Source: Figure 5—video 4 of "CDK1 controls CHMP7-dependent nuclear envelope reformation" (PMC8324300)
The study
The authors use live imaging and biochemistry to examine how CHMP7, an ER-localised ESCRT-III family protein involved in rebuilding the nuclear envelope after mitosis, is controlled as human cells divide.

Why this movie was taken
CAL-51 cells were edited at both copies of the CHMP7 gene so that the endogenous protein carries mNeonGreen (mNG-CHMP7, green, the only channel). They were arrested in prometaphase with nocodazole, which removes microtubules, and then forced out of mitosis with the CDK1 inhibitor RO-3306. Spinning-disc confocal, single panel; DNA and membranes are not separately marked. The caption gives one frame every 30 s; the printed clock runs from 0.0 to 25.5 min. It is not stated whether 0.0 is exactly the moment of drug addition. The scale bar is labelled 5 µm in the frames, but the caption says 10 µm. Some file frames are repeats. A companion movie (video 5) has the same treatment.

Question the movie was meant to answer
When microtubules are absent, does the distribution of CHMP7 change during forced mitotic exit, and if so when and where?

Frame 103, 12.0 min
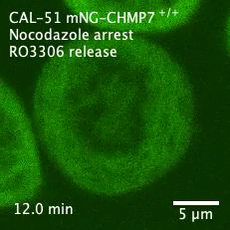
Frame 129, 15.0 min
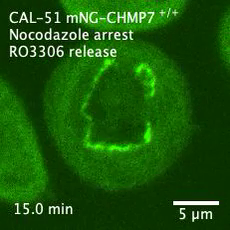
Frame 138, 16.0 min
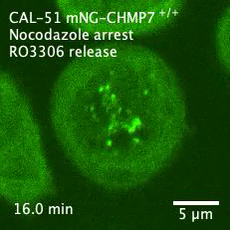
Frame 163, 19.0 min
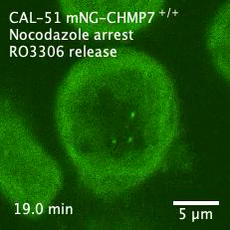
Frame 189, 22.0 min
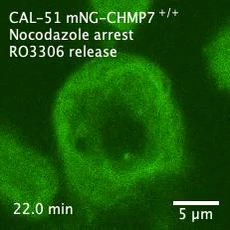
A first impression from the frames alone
An outer rim becomes inward-lying foci within about a minute without spindle fibres. Frames: a near-perimeter rim at 15.0 min is replaced at 16.0-16.5 min by about a dozen foci, mostly inside the CHMP7-poor region. Earlier measurement in the notes: the foci's spread falls by about a third while cell diameter falls by a tenth. Inference: the rim material may be drawn in, chromatin may bulge out past it, or the rim may dissolve while separate foci form deeper. The last would mean two CHMP7 populations instead of one maturing assembly.

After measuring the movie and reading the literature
Nuclear-sealing protein moves inward without spindle fibres
In both filmed human cells forced out of division without microtubules, the membrane-sealing protein CHMP7 first outlines the chromosome mass and is then found as beads deeper inside it within one to two minutes, the same order as in three cells with a one-poled spindle.

What cannot be settled comes first. The movie is one optical plane, every 30 s, with no DNA or membrane marker. Whether foci are new assemblies or displaced rim, and whether they truly lie inside the chromosome mass, is untested.

What is seen is clear. CHMP7, the ER-borne factor that starts ESCRT-III assembly on the new nuclear envelope, appears at 15.0 min as a nearly complete outline of the CHMP7-poor mass. The 15.5 min image, skipped by the first reader, shows the outline broken into beads a median 0.7 um away. By 16.5 min the old perimeter is empty and about eleven foci lie deeper; their spread has fallen from 4.5 to 1.6 um while the cell narrowed 9%. Repeated frames and saturation do not explain it.

I added one uniform test: does signal in an outer band peak before signal deeper than 1.2 um? It does in 5 of 5 endogenous-CHMP7 cells at a strict threshold, two in nocodazole and three with a monopolar spindle, by 0.5-2 min. At a looser threshold it holds in 4 of 5 and reverses in the companion nocodazole cell, where the reference outline was then taken too late. The change is graded: at 15.5 min outer and inner signal coexist, so the main cell alone allows either inward movement or fresh assembly.

The companion cell leans towards fresh assembly. Enclosed lighter pockets, visible from the start, light up in turn, the left one after its neighbouring rim has gone, and in-plane signal rises again. Against this, pocket association never reached p = 0.05, that cell later re-expands, and focus sites in the main cell were previously dark. HeLa GFP-CHMP7 cells were not clear, and the cycling HeLa cell shows no deep shift. Two kinds of CHMP7 are not needed.

The authors describe a wave from the spindle-distal to the spindle-engaged face with a monopolar spindle, report normal kinetics in nocodazole, and print this very cell without comment on the inward shift. A review notes that core envelope proteins first surround the mass and then concentrate at the core. What is left as new is small: in 2 of 2 filmed nocodazole cells the inward order survives loss of microtubules. Focus slip remains possible, since the dark region loses contrast at 15.5-16.0 min. A z-stack with DNA and LEM2 plus photoconversion of a rim segment would decide.

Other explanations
1. Rim material drawn in or coalescing: about 30%. For: beads at 15.5 are a median 0.70 um from the old rim; inner gain (about 25k) is within the outer loss (about 40k) in that step. Against: in-plane signal then falls instead of concentrating; in video 5 the left pocket lights after the nearby rim is gone.

2. Optical section slipping toward the top or bottom of the mass: about 18%. For: contrast of the dark region blurs at 15.5-16.0, cell width falls 9% and signal falls. Against: a broad dark region returns with an unlabelled edge and foci inside; the same order appears in four other cells. One plane cannot exclude it.

3. Chromatin bulging past a fixed rim, alone: about 3%. For: dark patches outside the beads at 15.5. Against: the foci hull shrinks about fivefold.

4. Two molecular CHMP7 populations: untested; one recycling pool gives the same images.

5. Repeated frames or saturation: rejected. Bleaching is not measured but cannot create new inner signal.

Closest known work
Nearest: PMC8324300 (source; passages and figures opened). Same: outer-to-inner wave under STLC, and this cell is printed. Left as new: stating and measuring the inward shift in 2 of 2 filmed nocodazole cells.

PMC7289584 (review, passages opened): core envelope proteins first surround the whole chromosome mass, then concentrate at the core. Same order; differs in being about core proteins on spindle-bearing disks. It also says BAF keeps membranes at the surface of the mass, which weighs against membrane deep between chromosomes.

PMC5069351 (passages opened): same CAL-51 mNG-CHMP7 line, normal mitosis; no interior shift in the text seen.

PMC6286407 (passages opened): ESCRT foci number and persistence in normal division.

PMC12607486 (passages opened): review; no inward wave found.

PMC10668030 (not opened, search summary only): CHMP-7 in hole closure around microtubules, worm.

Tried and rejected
Automatic scale reading failed. Cell outlines in checks merged neighbours; line profiles used instead. Foci do not sit on earlier light pockets in the main cell. Pocket rotation test in video 5 failed to reach 0.05 at any of 7 time points. First STLC ROIs included neighbours and gave noisy spread for B and C; replaced by tight ROIs. First run of the outer/inner test printed nothing and the second stopped after two cells. The outer/inner test failed for video 5 at threshold 50. My earlier wording that rim and foci are strictly sequential was too strong: both are present at 15.5 min.

